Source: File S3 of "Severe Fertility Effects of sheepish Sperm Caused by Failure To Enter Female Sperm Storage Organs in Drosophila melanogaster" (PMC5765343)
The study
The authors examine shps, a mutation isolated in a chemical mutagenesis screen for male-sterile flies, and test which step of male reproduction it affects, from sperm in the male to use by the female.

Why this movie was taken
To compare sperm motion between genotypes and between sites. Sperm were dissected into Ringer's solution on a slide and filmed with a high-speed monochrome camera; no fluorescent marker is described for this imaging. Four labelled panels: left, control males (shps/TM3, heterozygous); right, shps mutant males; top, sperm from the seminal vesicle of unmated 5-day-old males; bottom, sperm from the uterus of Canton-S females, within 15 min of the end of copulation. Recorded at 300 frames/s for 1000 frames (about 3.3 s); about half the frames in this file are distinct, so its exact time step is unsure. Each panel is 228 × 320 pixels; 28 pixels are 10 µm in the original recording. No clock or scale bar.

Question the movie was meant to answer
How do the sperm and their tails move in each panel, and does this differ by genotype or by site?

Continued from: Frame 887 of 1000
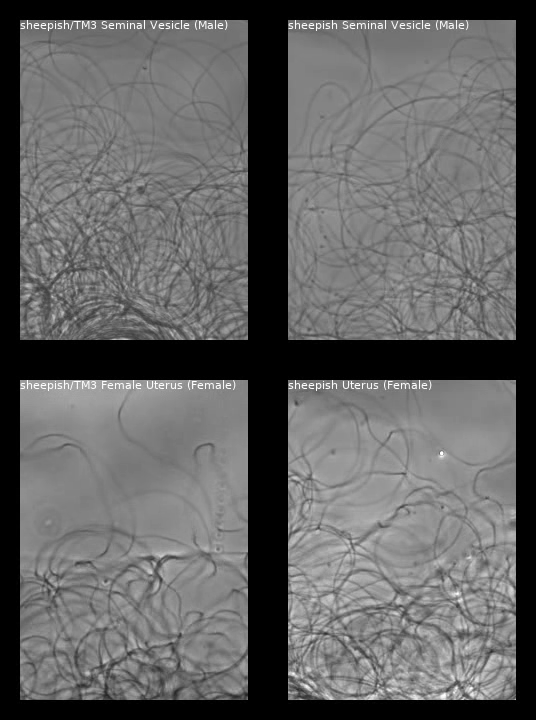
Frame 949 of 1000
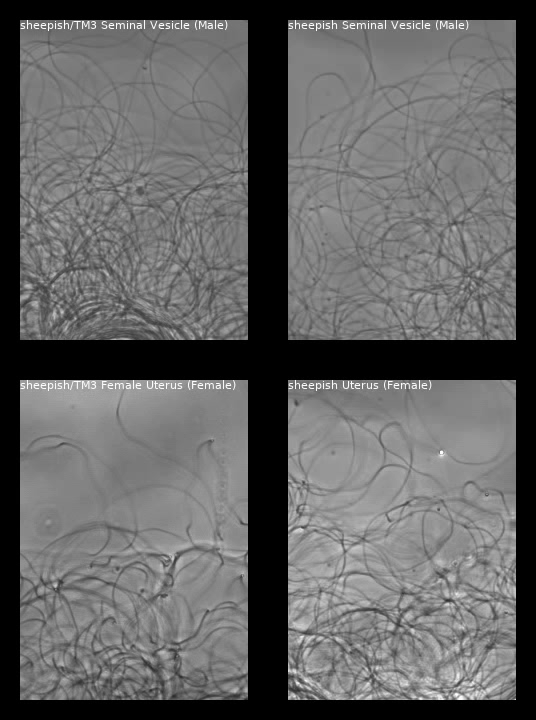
Mutant uterine sperm lose much of the bridge that their beating had pulled taut. The thick strand joining the ring's two shoulders thins to faint, separate tails, leaving hooked ends near the arch that curl and partly uncurl. Release or sliding of the tails probably explains this, although some may have left focus. The junction end hardly moves, so its earlier slip has nearly stopped.

One mutant tail above the ring tapers to a point, lifts into a rounded crest and becomes pointed again about 36 frames later, before rounding once more. That is roughly 8 cycles per second at the stated rate, and each bend runs inward along the tail. The bend just above it cycles faster, about every 24–28 frames (11–12 per second), so these are probably two crossing tails with separate rhythms.

In the control uterus, the right hook alternates between a rounded top and a pointed one about every 12 frames (25 per second), while both the left knot and the central focus persist. Mutant vesicle strands straighten around their star-like focus and the new outlying arch rises further; control vesicle arcs change little.

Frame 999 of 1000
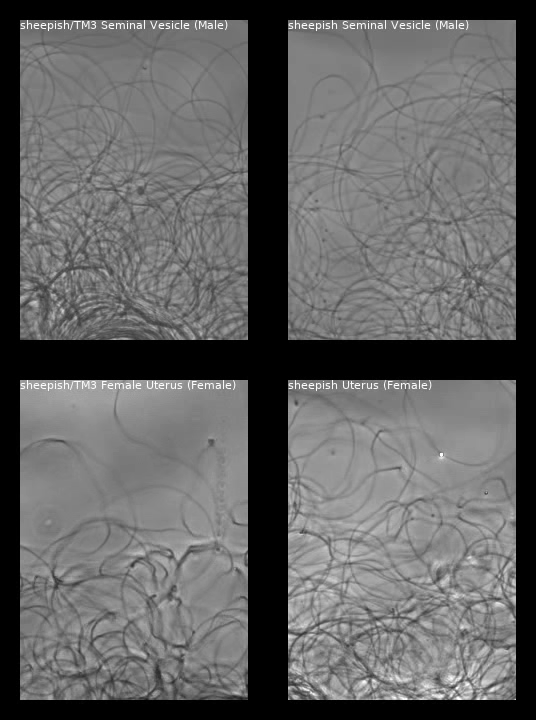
Mutant uterine axonemes are still cycling through bends as the recording ends. Above the ring, two bends that make up an S-shaped course keep different rhythms: the upper one alternates between rounded and pointed about every 28 frames (11 per second at the stated rate), the lower one about every 37 (8 per second). They look coupled here only because their phases briefly coincide, so they probably belong to two crossing tails. The taut bridge does not re-form, and hooked ends near the arch spread into separate short arcs.

In the control uterus, the right tail's hook rounds and comes to a point about every 12 frames, four times in this interval, or 25 per second. That is two to three times faster than these mutant tails, but other control tails beat at 12–14 per second and other mutant tails reached about 20, so the ranges overlap. Vesicle arcs change little in either genotype.

Loss of shps therefore does not abolish beating or wave propagation at either site. Thrust and swimming direction are not shown, so a subtler motility defect is not excluded; nor is one in a later step, such as entry into storage, which this movie does not show.

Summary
Drosophila sperm swim with a tail almost 2 mm long, in which dynein slides axonemal microtubules to make bends. In both genotypes, vesicle tails form smooth, overlapping arcs, while many uterine tails carry tighter hooks and kinks, so mutant males make, store and transfer sperm (frame 1). Throughout, tails of both genotypes propagate regular waves, mostly at about 8–25 per second (stated rate). In the uterus these travel at roughly 200–600 µm/s, some toward the mass and some away from it. From about 0.75 to 1.8 s, tangled uterine tails gather into foci, coils and cables that form and dissolve, probably through contact, drag and tension. In the mutant uterus, the junction shifts and a strand draws taut by about 2.5 s (frame 763), then loosens by about 3.2 s. In the mutant vesicle, an outlying loop shrinks steadily from 28 µm and is drawn in by about 1.5 s (frame 461), so a tail probably slides along its length. Control vesicle arcs keep their outlines and show only small waves.

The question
The movie answers this partly. Tails of both genotypes beat and carry waves at both sites, so loss of shps does not abolish motility before or soon after transfer. The clearer difference is by site: small waves on smooth arcs in the vesicle (frames 1, 533, 999), but large, repeatedly reversing hooks in the uterus (frames 225, 763, 999). In the uterus, rates overlap: about 12–25 per second on control tails and 8–21 on mutant tails, perhaps slower on average in the mutant. In the vesicle, the clearest control tails beat at about 7–15 per second and several mutant tails at 20–25, and mutant tails rearranged more, but looser packing could explain that. Each condition is one field with few clear tails, heads are not visible and the time step is uncertain, so a subtler defect remains possible. Storage and fertilisation are not shown.

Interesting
1. Control tails beat faster in the uterus than in the vesicle; the few mutant tails measured did not. Other work found such a rise in normal sperm but not in amo mutants, which fail to reach storage (PMC3098850). Confidence is low, because packing and tail choice could explain it. Many isolated tails per genotype and site should be timed at one verified frame rate.

2. Uterine sperm form transient shared bundles, and one mutant junction moved 7–8 µm in roughly 0.2 s. Entangled beating may generate collective tension that helps or hinders sperm leaving the mass. The movement is clear, its function speculative. Sparsely labelled sperm could be tracked in bundles and alone, in an intact tract.

3. Waves run outward from the mass on some tails and inward on others. Cells may lie in opposite orientations, or may reverse their waves. The directions are clear, the reason is not. Sperm with marked heads would show which way each wave runs along the cell; normal sperm mostly swim tail-first in the female tract (PMC3098850).

